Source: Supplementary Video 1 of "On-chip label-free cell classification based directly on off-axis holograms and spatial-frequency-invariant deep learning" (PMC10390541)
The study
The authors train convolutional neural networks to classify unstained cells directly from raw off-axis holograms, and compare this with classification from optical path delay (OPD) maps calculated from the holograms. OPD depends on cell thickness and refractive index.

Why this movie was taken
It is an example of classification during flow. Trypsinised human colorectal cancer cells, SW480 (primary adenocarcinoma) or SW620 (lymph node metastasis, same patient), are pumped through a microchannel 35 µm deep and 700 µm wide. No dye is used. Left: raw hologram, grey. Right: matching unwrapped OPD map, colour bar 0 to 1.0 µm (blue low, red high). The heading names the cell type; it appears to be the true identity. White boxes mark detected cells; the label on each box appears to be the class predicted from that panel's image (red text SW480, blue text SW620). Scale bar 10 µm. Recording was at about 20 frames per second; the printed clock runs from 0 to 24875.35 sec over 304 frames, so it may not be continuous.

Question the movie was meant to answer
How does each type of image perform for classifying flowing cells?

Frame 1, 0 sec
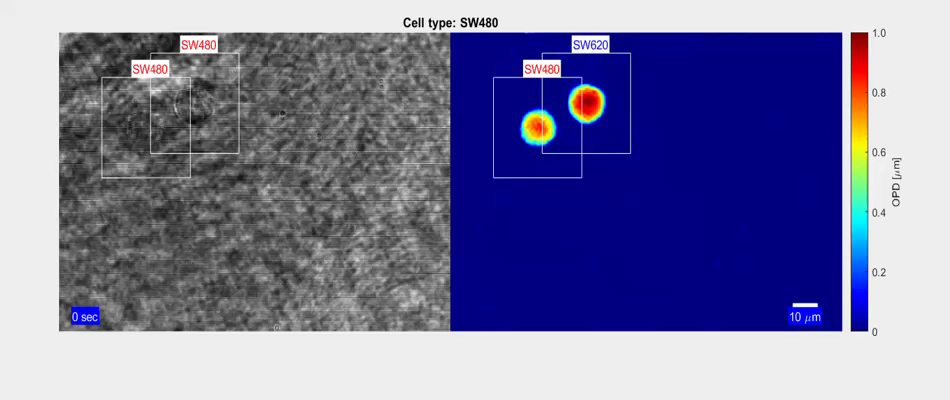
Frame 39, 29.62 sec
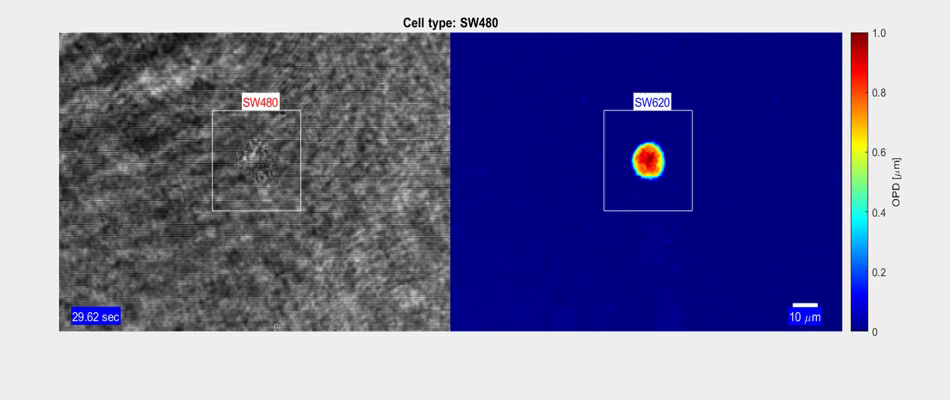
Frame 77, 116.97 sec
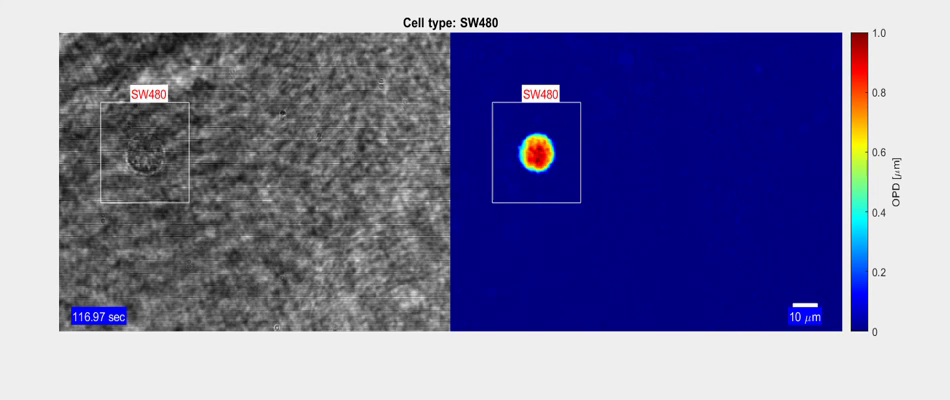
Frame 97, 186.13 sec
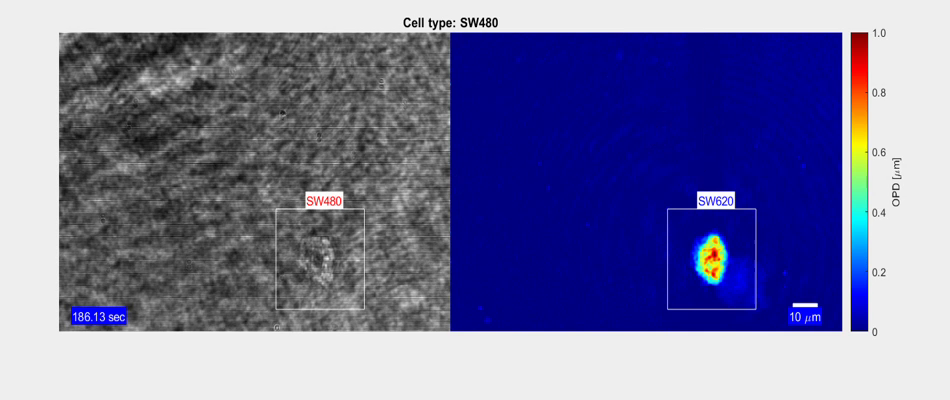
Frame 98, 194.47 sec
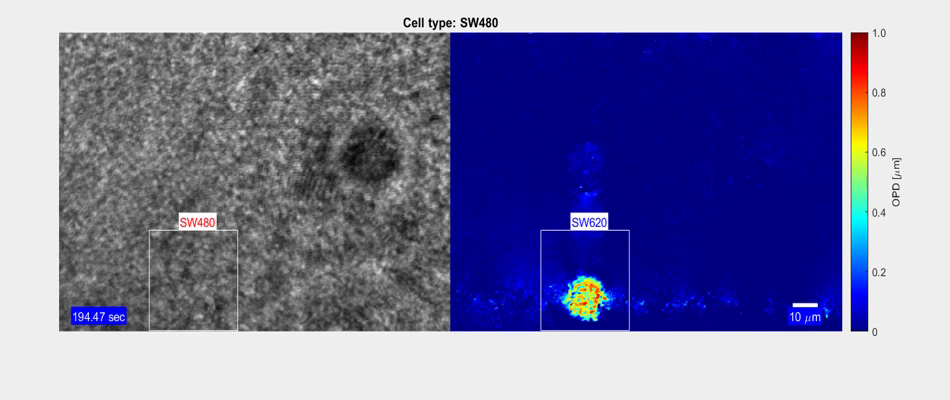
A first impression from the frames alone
The clock can be decoded: three frame intervals, and many SW620 pictures are missing. The notes suspected that the clock adds up successive times, and its values confirm it. In frames 1-97 it follows 0.04*k(k+1)/2 (frame 9 = 1.44, frame 18 = 6.12, frame 87 about 149.6), so the true interval is about 0.040 s. In frames 98-151 the clock steps rise by about 0.086 s per picture from 8.34 s. In frames 191-304 they fit 89 + k/3 s to within rounding, so the interval is about 0.33 s, not 0.05 s. From frame 229 on, the fit works only if pictures are missing: frames 229 to 232 span 13 recorded intervals (13 x 104 = 1352 s of clock) and frames 298 to 304 span 19. The SW620 run then covers about 63 s and shows about 114 of 190 pictures. Frames 152-190 do not fit one simple series. This changes the speeds in the notes and the cell-identity arguments across gaps. For example, frames 254 to 255 would be 1.33 s apart.

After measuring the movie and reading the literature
Broken movie clock reveals 153 skipped pictures
The clock printed on this cell-flow movie adds up wrongly, so its near seven-hour span is false, and undoing the sum shows that 153 of 457 picture numbers are not shown, at least 32 of them at moments when a cell was very probably in view.

What cannot be tested comes first: without original timestamps or the skipped pictures, neither the true interval nor the reason for the omissions can be established.

The movie shows unstained SW480 and SW620 cells drifting through a channel under a clock that implies almost seven hours. Every speed, and every claim that two pictures show the same cell, depends on that clock.

All 304 readings follow one rule: each picture adds its serial number times a fixed interval. A single counter from 0 to 456 reproduces 304 of 304 values to 0.006 s. The intervals correspond to 25.015 pictures per second (frames 1-97 and 152-187), 11.635 (98-151) and 3.000 (188-304). All 32 gaps decode exactly; randomised gaps do so in 0.08% of trials. The first reader's formulae and its SW620 counts are right. Its statement that frames 152-190 fit no simple series is wrong: 77 SW480 numbers are skipped, as well as 76 SW620.

Not all skipped pictures were empty. One SW480 cell lies still between frames 153 and 156 while 21 numbers are skipped; in 12 of 32 gaps, covering 32 of 153 numbers, an object sits almost unmoved on both sides. A cell was very probably in view in those 32; nothing is known of the other 121. Why they were dropped is untested. Failed detection or phase unwrapping is my first guess. Hologram errors are no commoner beside SW620 gaps (13 of 45) than elsewhere (26 of 72), which does not test the skipped pictures.

The step from fitted to true interval is not supported. Exactly 3 per second looks like a file setting (inference); the paper states about 20. Nor does the counter measure elapsed time. In frames 1-97 a new cell appears as the last one leaves in all six hand-overs, with no number skipped, so empty pictures were probably removed before counting. In SW620 all cells are replaced across 11 of 86 consecutive numbers. No such hand-over occurs in frames 98-187. The reader's 63 s for SW620 and 1.33 s for frames 254-255 are therefore conditional on a nominal rate, and the counter gives only picture order and a minimum number of omissions.

The text I read does not mention this, although Fig. 4b-d print three of the faulty values, including 3350.35 sec. The published accuracy table concerns about 14,700 frames and is not challenged here. That nominal rates cannot replace verified timing is already stated elsewhere (PMC13765927).

This is a display error with unexplained omission of pictures in one example video. It matters to anyone re-measuring the file and carries no new biology. Original timestamps, and numbers 163-176 (between frames 153 and 154), would settle the rate and the reason.

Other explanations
1. Fitted intervals are the true acquisition intervals (the reader's view). For: 12 px per picture (frames 6-26) gives about 120 micrometres/s at 0.04 s, scale estimated by me as about 0.4 micrometre per px; the pump rates imply a mean of about 80-340. Against: 0.05 s gives about 100, equally acceptable; frames 98-151 give about 19 at 0.086 s and about 33 at 0.05 s, below that mean on either reading; SW620 cells slow down, so they cannot calibrate time; 3.0000 is suspiciously round. About 0.2 for SW620; open for the 25 per second segments.
2. All skipped pictures were empty. Against: 12 of 32 gaps bracketed by an almost unmoved object. About 0.02.
3. Skipped because detection, phase unwrapping or a quality filter failed. For: OPD ragged in frames 152-155, clean from 156. Untested on the skipped pictures. About 0.55 as main cause.
4. Chosen by hand or by classification result. Hologram errors are not enriched beside SW620 gaps (13 of 45 pictures against 26 of 72, Fisher p = 0.55), but this does not test the skipped pictures. About 0.25.
5. A true clock or continuous 6.9 h recording: excluded by the fit (under 0.01).

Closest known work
Nearest on the timing issue: PMC13765927 (opened, passages), on road-accident video, states that a nominal frame rate cannot substitute for verified frame timing and that a uniform time-scale error carries proportionally into speed. Same general warning; different field. Source PMC10390541 (opened): prints three of these clocks in Fig. 4 without comment. PMC11754690 (opened, passages): a related off-axis hologram method that filters detected cells by area, axes ratio, circularity and eccentricity; a similar filter could drop pictures here (inference). What is left as new: only the decoding of this one file, a data-quality point. The search for a correction to the source returned none.

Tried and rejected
Reading 855.29 at frame 153 left a 0.058 s misfit; corrected to 855.35. Text-box widths agree with the digits of 304 of 304 but check only the digit count, so they did not catch that error. Cell speed across gaps could not confirm the skip count. Against a steady interval: one doublet (frames 86-94) moves 12, 56, 57, 12, 15, 48, 11, 6 px while the counter rises by one, and two cells in frames 62-71 take correlated steps (r = 0.93, 8 steps); uncounted pictures, uneven timing and pulsing flow cannot be told apart. No hand-overs occur in frames 98-151 (0 of 53) or 152-187 (0 of 31), so removal of empty pictures before counting is seen only in frames 1-97, and possibly SW620. Label counts miss some overlapping or border boxes, so I make no accuracy claim.

